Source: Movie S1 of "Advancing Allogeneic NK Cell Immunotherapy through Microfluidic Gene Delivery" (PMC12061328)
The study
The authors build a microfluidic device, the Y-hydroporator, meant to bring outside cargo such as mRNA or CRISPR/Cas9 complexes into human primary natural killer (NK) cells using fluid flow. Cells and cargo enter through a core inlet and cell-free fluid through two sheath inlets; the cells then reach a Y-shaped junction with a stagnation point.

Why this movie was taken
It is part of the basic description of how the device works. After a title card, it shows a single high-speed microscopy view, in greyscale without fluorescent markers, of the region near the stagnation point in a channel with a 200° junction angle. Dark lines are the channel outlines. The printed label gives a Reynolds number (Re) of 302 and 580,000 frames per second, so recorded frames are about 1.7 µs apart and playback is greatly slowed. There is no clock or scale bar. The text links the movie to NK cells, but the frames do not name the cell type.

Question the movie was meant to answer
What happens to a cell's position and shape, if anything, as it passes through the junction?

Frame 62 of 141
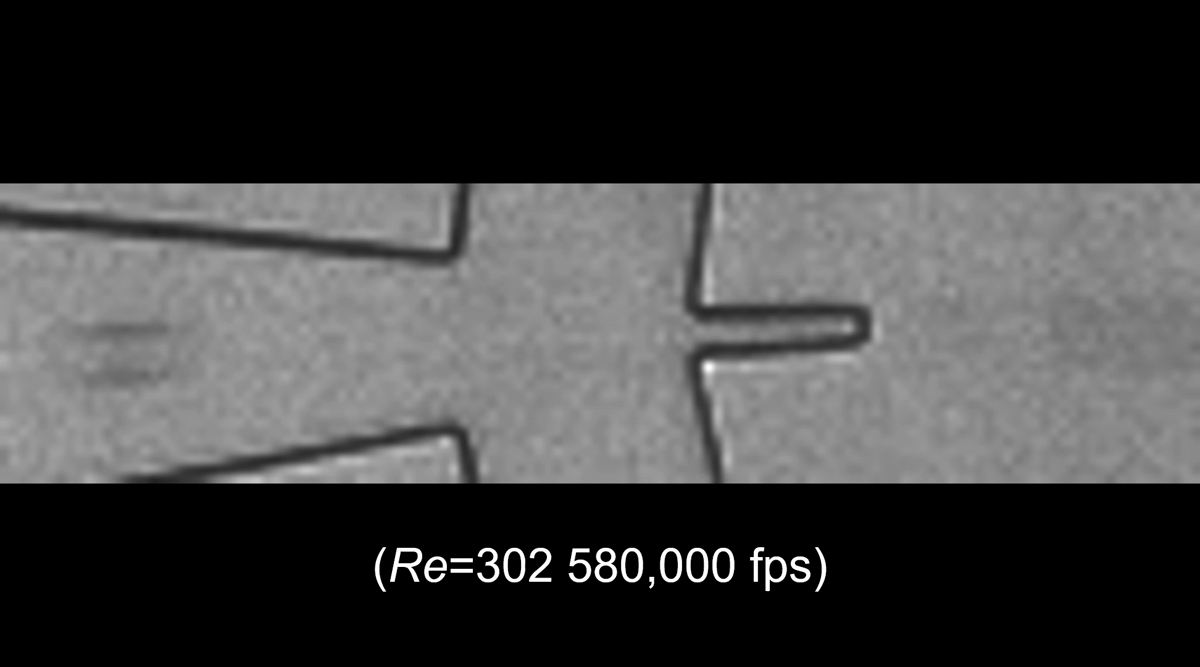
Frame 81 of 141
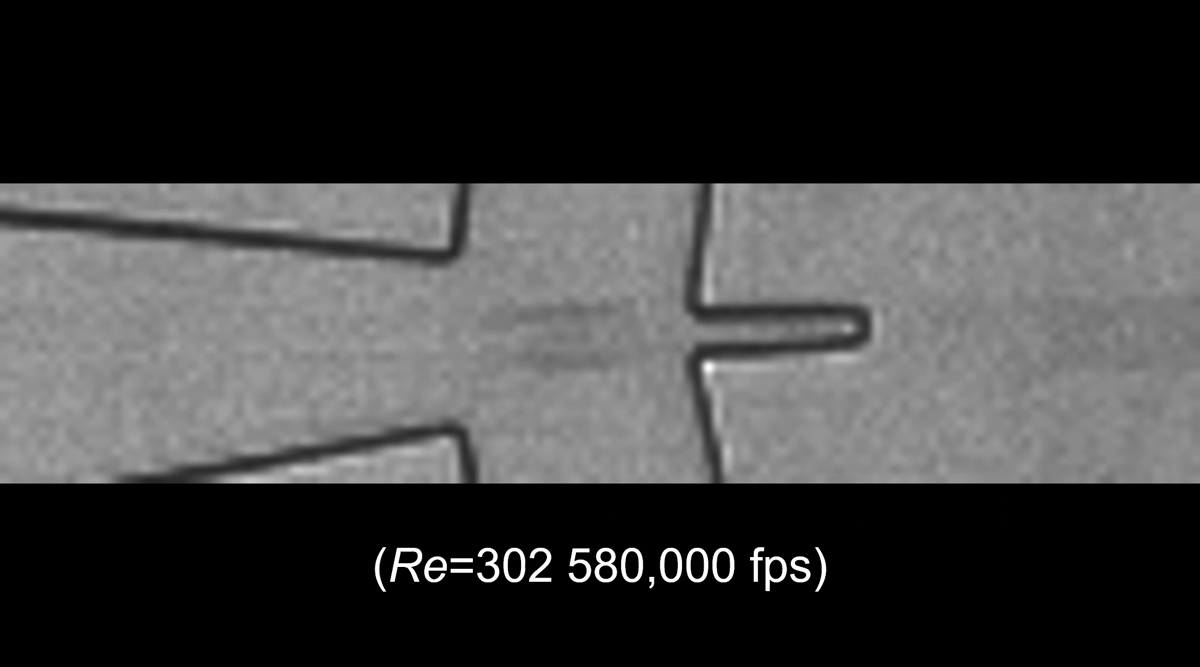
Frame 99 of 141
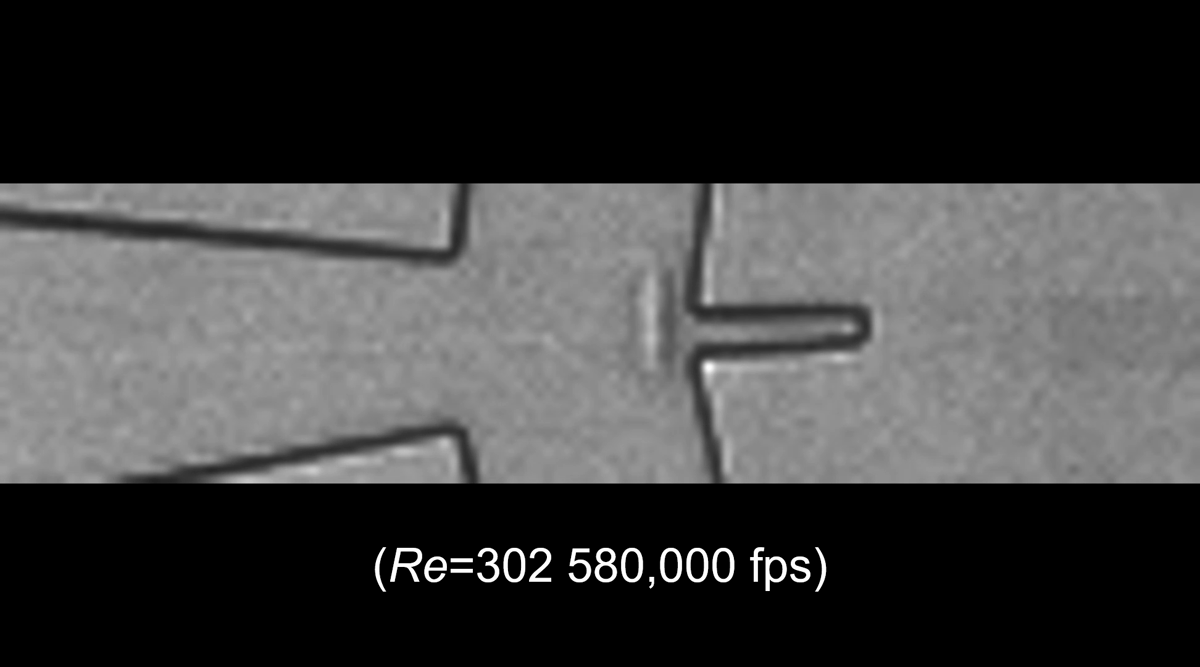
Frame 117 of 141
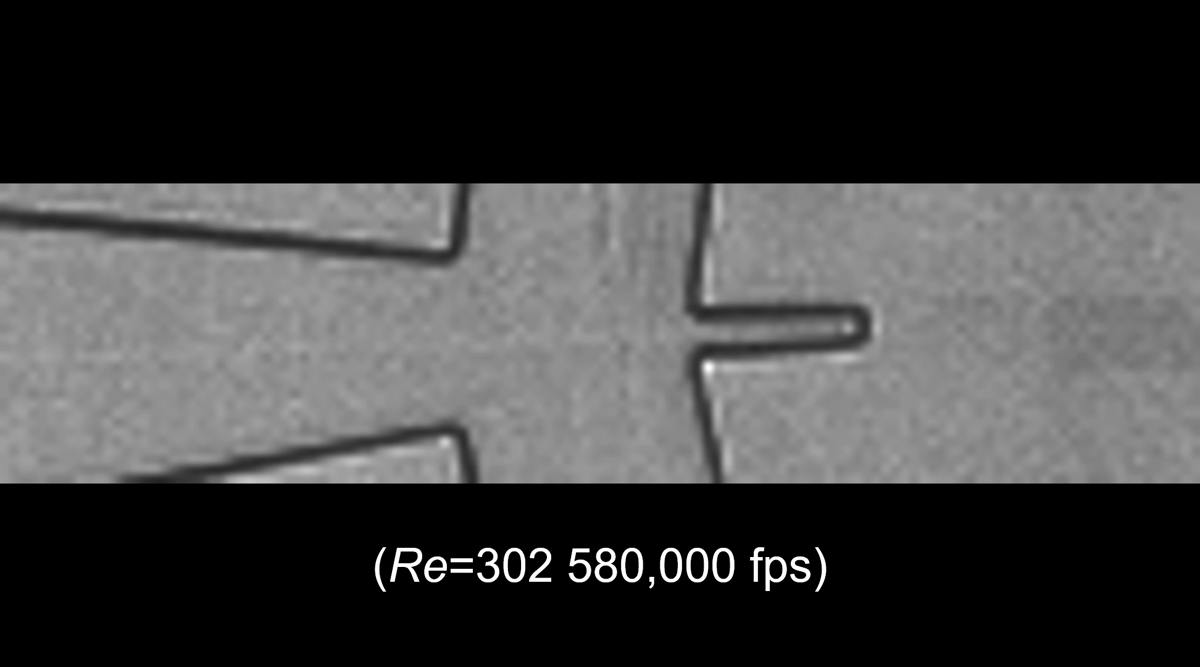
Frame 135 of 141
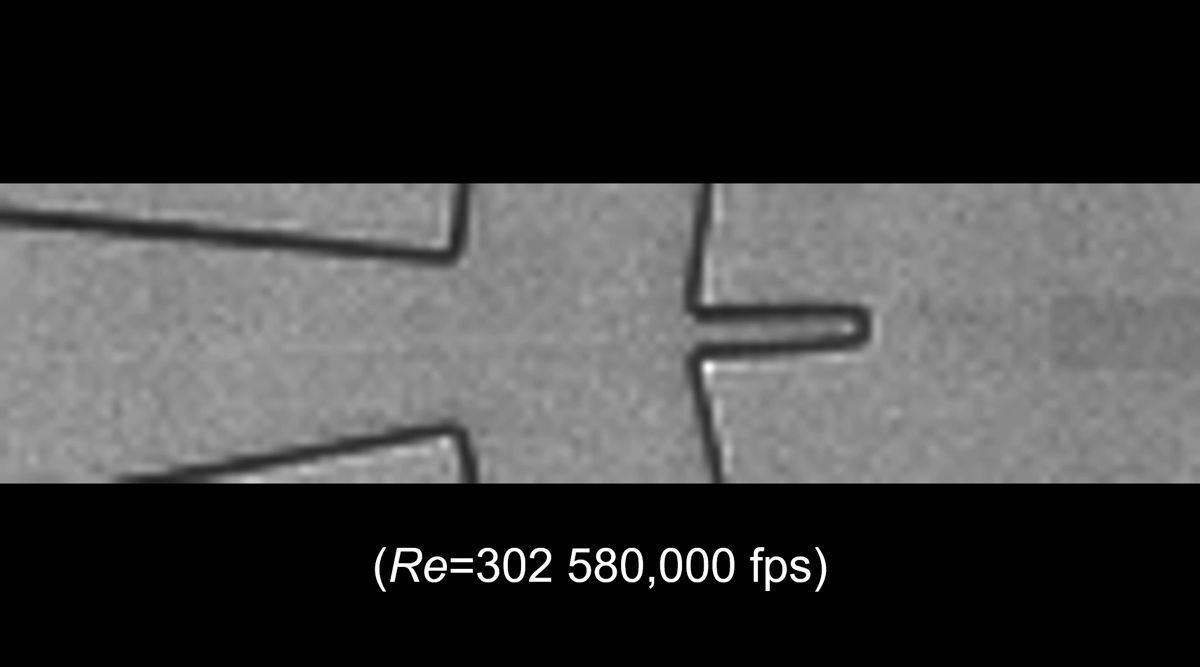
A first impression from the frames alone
The cell swings toward and away from the recess wall almost once per recorded image, so the true swing rate is at or beyond the camera's limit. Seen: in successive sampled images the cell is at the wall (89-92), away (96), near the wall (99), away (108), near (112), away (117). It is then faint and intermediate (123). The swing is roughly half a cell diameter and does not clearly die down, while the channel walls stay still, so camera shake is not the cause. Established: sampling that alternates every image sits at the Nyquist limit, so a faster motion could look the same. Inference: one cycle takes about 3.4 µs if no images were skipped and there is no aliasing. A single elastic rebound from the wall would decay, so orbiting in a vortex about the outlet axis fits better. The cell may then be loaded repeatedly during one passage, which the simple picture of one stretch at a stagnation point leaves out.

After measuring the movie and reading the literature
Stretched cell swings to and from the wall
In one filmed cell, and apparently a second one printed in the paper, the cell moves away from and back towards the wall about every two camera images as it leaves the junction, which fits being carried round in a corkscrew flow, although rotation itself cannot be seen.

What cannot be tested comes first. One camera view gives no depth, there are no beads, faster images or raw files, and the paper's 180° series in Fig. S1 could not be opened. Rotation and its effect on the cell membrane are therefore inferred or unknown.

The swing itself is seen. Movie S1 holds 13 distinct images, each repeated about six times. In 1 of 1 cell the centroid moves 671, 626, 659, 623, 664, 628 px, with noise error near 1 px. Both edges move together, so the body shifts rather than only changing shape, and the walls do not follow. The sixth step, +17 px, is cut by the field edge.

Repetition is limited. Fig. 1B, probably another cell in a mirrored view, alternates for six steps from 10.3 to 20.7 µs. In S2, the 220° channel, one retreat and return is clear. A second cycle appears only as distance from the receding wall; in absolute position it fails in all four measures.

The best explanation is a corkscrew path around the outlet axis, at about 70%. The centroid returns to nearly the same two positions, and steps after the first keep ratios of 0.9-1.1. Outward displacement grows each image, as for a simulated sphere in a junction vortex, although that sphere's swings were damped. Against this, a bounce that loses half its motion each swing fits the right edge better and mid-extent equally well, and six unrelated positions would alternate perfectly 17% of the time. A bounce therefore stays possible, and may contribute to the first and largest step. A flow that oscillates by itself is not excluded by three cells.

The reader's claim that the true rate may lie beyond the camera is weaker. One turn per two images needs only about 0.4 of inlet speed; the next faster option needs more than inlet speed even without blur. About 290 kHz is the likelier rate. Repeated loading of the membrane is untested.

Most of this is ordinary. The paper credits 'helical recirculating flows', draws helices in Fig. 1A and prints the alternation in Fig. 1B without comment. Fig. 2 and the graphical abstract add no time course. Spiral paths are known for simulated spheres and filmed spheroids. What may be new is the measured swing and approximate rate in one stretched cell, unless the authors' unread earlier T-junction paper has it. Rigid beads in the same chip, filmed faster and from the side, would decide: an orbit should persist, an elastic bounce of the cell should not.

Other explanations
1. Elastic rebound from the wall (about 15%). For: the first retreat follows apparent contact and is the largest step (-45 px). A decaying bounce losing half each swing fits mid-extent about as well as undamped alternation (rms 8.2 v 8.5) and the right edge better (7.5 v 9.8). Against: it fits the centroid worse (12.0 v 3.9) and the left edge worse (9.3 v 7.3), and later swings do not shrink steadily in any measure. A single retreat with drift, using one more parameter, is worse for centroid (16.0), left edge (12.6) and mid-extent (11.1) but equal for the right edge (9.7 v 9.8). A bounce may add to the first swing.

2. Time-periodic flow or vortex wobble (about 9%). For: such fluctuations near the stagnation point are cited for cross-slots. Against: order after contact agrees in S1, S2 (first two steps) and Fig. 1B, but three cells cannot exclude it.

3. A faster orbit aliased by the camera (about 3%). Against: the speed and blur limits above.

4. Artefact such as reordered images, shake or contrast shift (about 3%). Against: monotonic approach, both edges moving together, stationary walls, consecutive 1.72 µs stamps in Fig. 1B. Raw images were not available.

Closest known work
Nearest: PMC10372015 (opened). Simulated rigid sphere, two-inlet cross-slot, Re 120. Same: revolution about the outlet axis gives oscillating projected paths, widening peak spacing, dependence on entry position. Differs: rigid, no recess or Y junction, lower Re, damped peaks, no experiment.

PMC12087746 (opened by keyword): living stem-cell spheroids filmed on spiral paths in a millimetre cross-slot at Re 52 and 104, more complex from Re 139. Differs in size, speed and geometry.

PMC12061328 (source): asserts helical recirculation and prints the motion, unmeasured.

PMC6445007 (opened by keyword): cell stretching at ~500,000 fps; the passages read describe no orbit.

Left as new: only the measured swing and its approximate rate for a single stretched cell, and a short version at 220°. The authors' earlier T-junction paper (their ref. 22a) was not found or read and may already contain these.

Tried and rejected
First background-subtracted sheet was cropped in y and redone. Per-image wall fit was disturbed by the nearby cell, so local wall position came from the median image. Shape change without translation was rejected because both edges move together. A bounce losing half each swing was tested and not fully rejected: right edge and mid-extent do not favour the undamped model. An independent repeat in S2's absolute position was tested and failed. Fig. 1B being S1 simply flipped was judged unlikely but not excluded. The 1.5 and 2.5 turns-per-image rows with blur are model-sensitive and used only as a direction. Absolute speeds were not used, as the figure's scale bar makes the cell look unusually small. Ten searches gave no closer junction-orbit paper than those named.

